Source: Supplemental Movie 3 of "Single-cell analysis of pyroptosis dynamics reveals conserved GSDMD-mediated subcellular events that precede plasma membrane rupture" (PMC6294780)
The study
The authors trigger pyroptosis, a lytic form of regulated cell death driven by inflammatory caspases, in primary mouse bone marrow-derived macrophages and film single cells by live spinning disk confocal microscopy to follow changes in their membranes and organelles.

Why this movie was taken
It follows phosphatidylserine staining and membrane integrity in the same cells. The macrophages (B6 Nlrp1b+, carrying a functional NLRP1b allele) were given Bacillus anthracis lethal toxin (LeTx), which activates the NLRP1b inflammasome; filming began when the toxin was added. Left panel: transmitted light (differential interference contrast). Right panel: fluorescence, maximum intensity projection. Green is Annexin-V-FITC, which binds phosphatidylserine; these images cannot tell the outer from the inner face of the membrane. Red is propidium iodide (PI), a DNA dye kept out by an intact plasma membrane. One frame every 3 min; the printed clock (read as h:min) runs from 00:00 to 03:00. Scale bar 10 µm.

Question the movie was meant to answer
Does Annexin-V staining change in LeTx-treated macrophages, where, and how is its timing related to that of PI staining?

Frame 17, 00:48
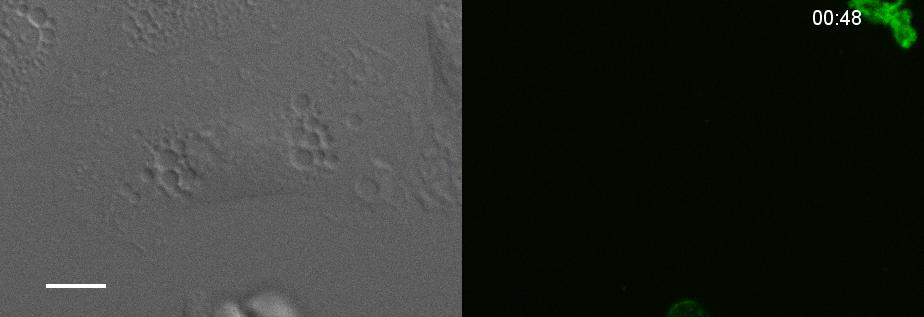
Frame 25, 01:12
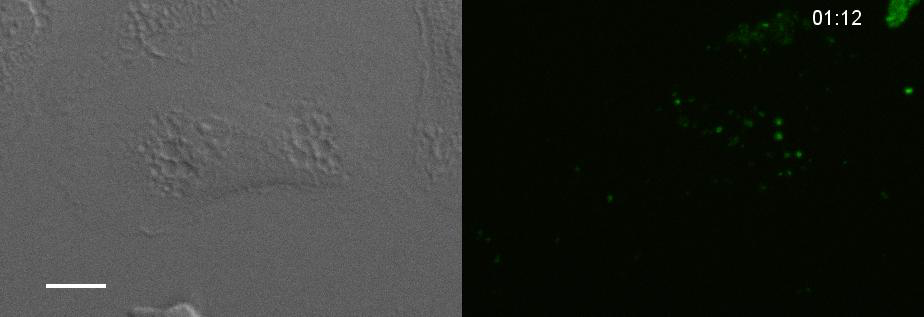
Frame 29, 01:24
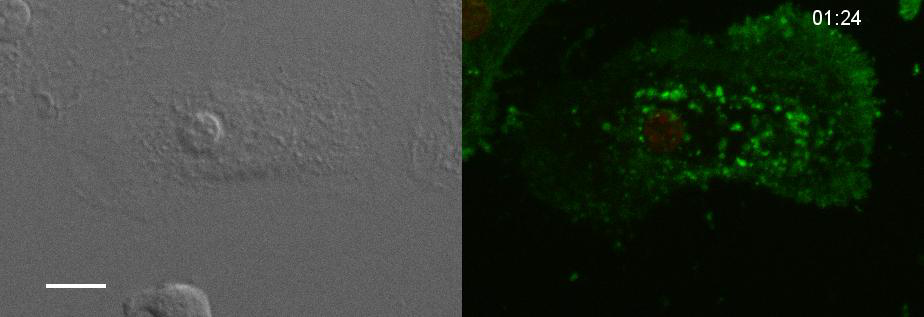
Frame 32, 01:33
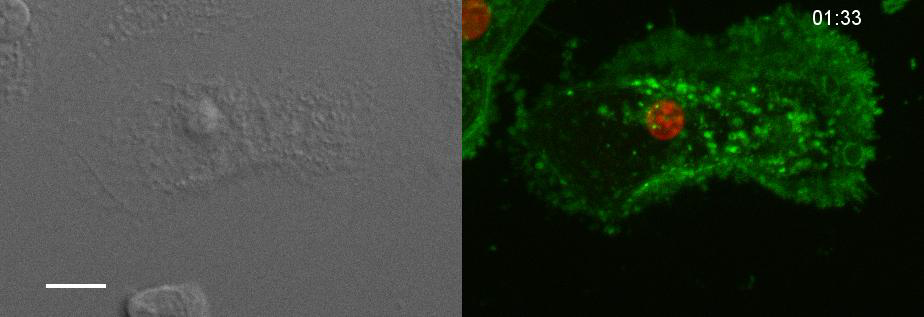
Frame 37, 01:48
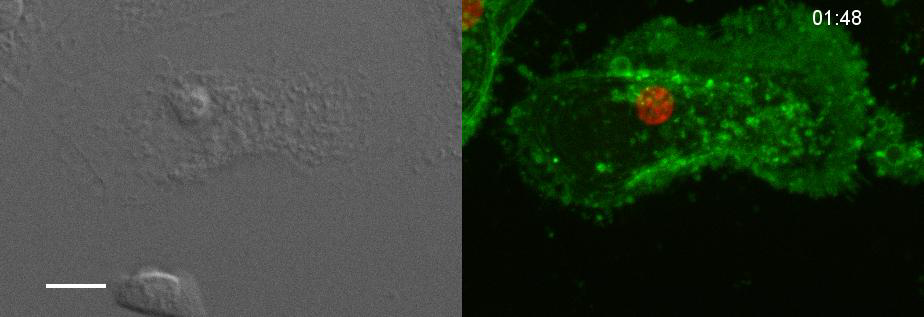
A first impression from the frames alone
The early puncta may be endocytic compartments whose swallowed Annexin-V-FITC suddenly lights up. Seen: the cell ruffles and gathers vacuoles for an hour in Annexin-V-containing medium. Many spots then appear within about 3 to 6 min, mostly in mid-cell and around a vacuole cluster; at least one is ring-like at 01:15, and most stay in place after lysis. Known: fluorescein is dimmed by acidic pH, and Annexin-V needs calcium to bind. Inference: collective lighting up could report loss of acidity or a calcium rise in endolysosomes, or lipid exposure on the luminal face, instead of phosphatidylserine on the cell surface. This would make compartment damage, not surface scrambling, the first visible step.

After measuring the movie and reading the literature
Dye spots before lysis in one dying macrophage
Minutes before one toxin-treated macrophage burst, dozens of small spots of a lipid-binding dye appeared over its cell body, but whether they lie on the surface or inside swallowed compartments was not, and cannot be, tested from this movie.

What is untested comes first. The published movie is a projection with one Annexin dye, so it cannot place the spots on or in the cell, and no quencher, chelator, pH-insensitive probe or dextran was used. Any cause is inference.

What is seen: in one macrophage, spots appear over the cell body before PI. For an hour it is dark: the brightest pixel in frames 13-22 is 10-17 over a background near 7.6. Spots then number 2, 15, 34, 49 and 70 at frames 24-28. PI is marginal at frame 27 and clear from 28, when diffuse green covers the cell. Mock cells stay blank. The burst occurs in 1 of 3 cells in this movie followed through PI entry, and 0 of 1 in the FlaTox movie, where sparse spots start some 50 min before PI beside a dying neighbour.

Details offered for swallowed dye are mixed. Of two DIC vacuole clusters, the right is enriched in spots and the left has none in frames 25-27. If unmasking were general, both should light; but the whole left half is spot-poor, so this is moderate evidence. The 'ring' is a filled disc. Persistence after lysis is only modestly above chance. No dim pattern precedes the spots, and the rise of about 20-fold or more is hard to get from acid quenching alone, with unknown display scaling as a caveat.

Spots and later diffuse label share a side of the cell, and an edge patch lights with the first spots, favouring newly accessible phosphatidylserine. Against this, the spots are densest in the middle while diffuse label is strongest at the far right, and a cell-body position suits internal compartments as well. I put accessible lipid at about 45%, luminal binding 17%, acid de-quenching 12%.

Timing does not decide. Calcium rises 12-15 min before PI and LysoTracker falls 6-9 min before lysis, in other cells. Single-cell curves show most LeTx cells gaining Annexin 3-6 min before PI, later than this cell.

The paper shows these spots in Fig. 2a and warns that inner and outer staining cannot be separated; the passages read do not discuss spots or quenching. Toxin-induced acidity loss is published (PMC2775945), as is TMEM16F scrambling in gasdermin death (PMC5833444). The observation is therefore already in the source; the compartment reading is a fair but untested caution for one cell.

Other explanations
1. Calcium rise or lipid exposure inside compartments, letting internal probe bind, about 17%. For: cell-body position, enrichment on the right vacuole cluster. Against: left cluster dark; no test possible here.
2. Swallowed Annexin-V-FITC de-quenched by loss of acidity, about 12%. For: FITC is pH-sensitive (established); LysoTracker falls 6-9 min before lysis in the text, and in Movie 9 from about 72 to 45 between 01:24 and 01:28 with Sytox rising from about 01:32. Against: left cluster has 0 spots; nothing above 17 before frame 23 against 208 at frame 27, about 20-fold or more above background, which acid quenching of intact fluorescein would not easily give (inference; black level and gamma unknown); the medium itself is invisible. Caution: the left half of the cell is spot-poor as a whole (1, 3, 4 spots in its vacuole column at frames 25-27), so the dark left cluster is weaker evidence than its zero suggests. LysoTracker and Annexin timing come from different cells and do not separate the ideas.
3. Lysosome exocytosis or membrane-repair vesicles at the surface, about 12%. Timing fits; no marker.
4. Annexin-positive debris or vesicles from dying neighbours, about 10%. For: floating green particles here; Movie 5's early spots begin beside a dead neighbour. Against: smooth build-up ending in this cell's own lysis.
5. Display, focus or compression artefact, about 4%. Background has no step; mock is blank.

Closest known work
Nearest: PMC6294780 (opened; source). Same cell and same spots in Fig. 2a, Annexin before PI in 18 cells; does not discuss a compartment reading. Left as new: only the untested suggestion that the spots are compartments.
PMC2775945 (opened, passages): lethal toxin causes Nlrp1b-dependent loss of lysosomal acidity; lysosomes look structurally normal, and the authors argue against major lysosome exocytosis, which also counts against rival 3. No Annexin imaging in the passages read.
PMC5833444 (opened, passages): TMEM16F contributes to gasdermin-D-N death and calcium-induced PS exposure is lost without it; flow cytometry in HEK293/HAP1 cells, no live spots.
PMC3868505, PMC9622947, PMC11913443, PMC6080606: search listing only, not opened; leads.
A search for Annexin-FITC quenched in endosomes listed nothing on this exact misreading.

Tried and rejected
Frame-to-frame spot matching against shifted controls: modest persistence, too weak for 'most stay'. Search for weak spots before onset: my first version was contaminated by the printed clock (255 values) and a cell mask that merged neighbours; re-measured in a clean box. Ring test: filled disc. Left-cluster zero: weakened, because the left half is spot-poor overall. CTB Movie 13: spots in mock and treated cells from the start, no usable test. Fluo4 Movie 15: diffuse rise before PI, spots with or after it; no Annexin. First LysoTracker measurement included white overlay pixels and was discarded, repeated masked. Not possible here: depth placement, external quenching, calcium chelation, dextran or LysoTracker overlap.

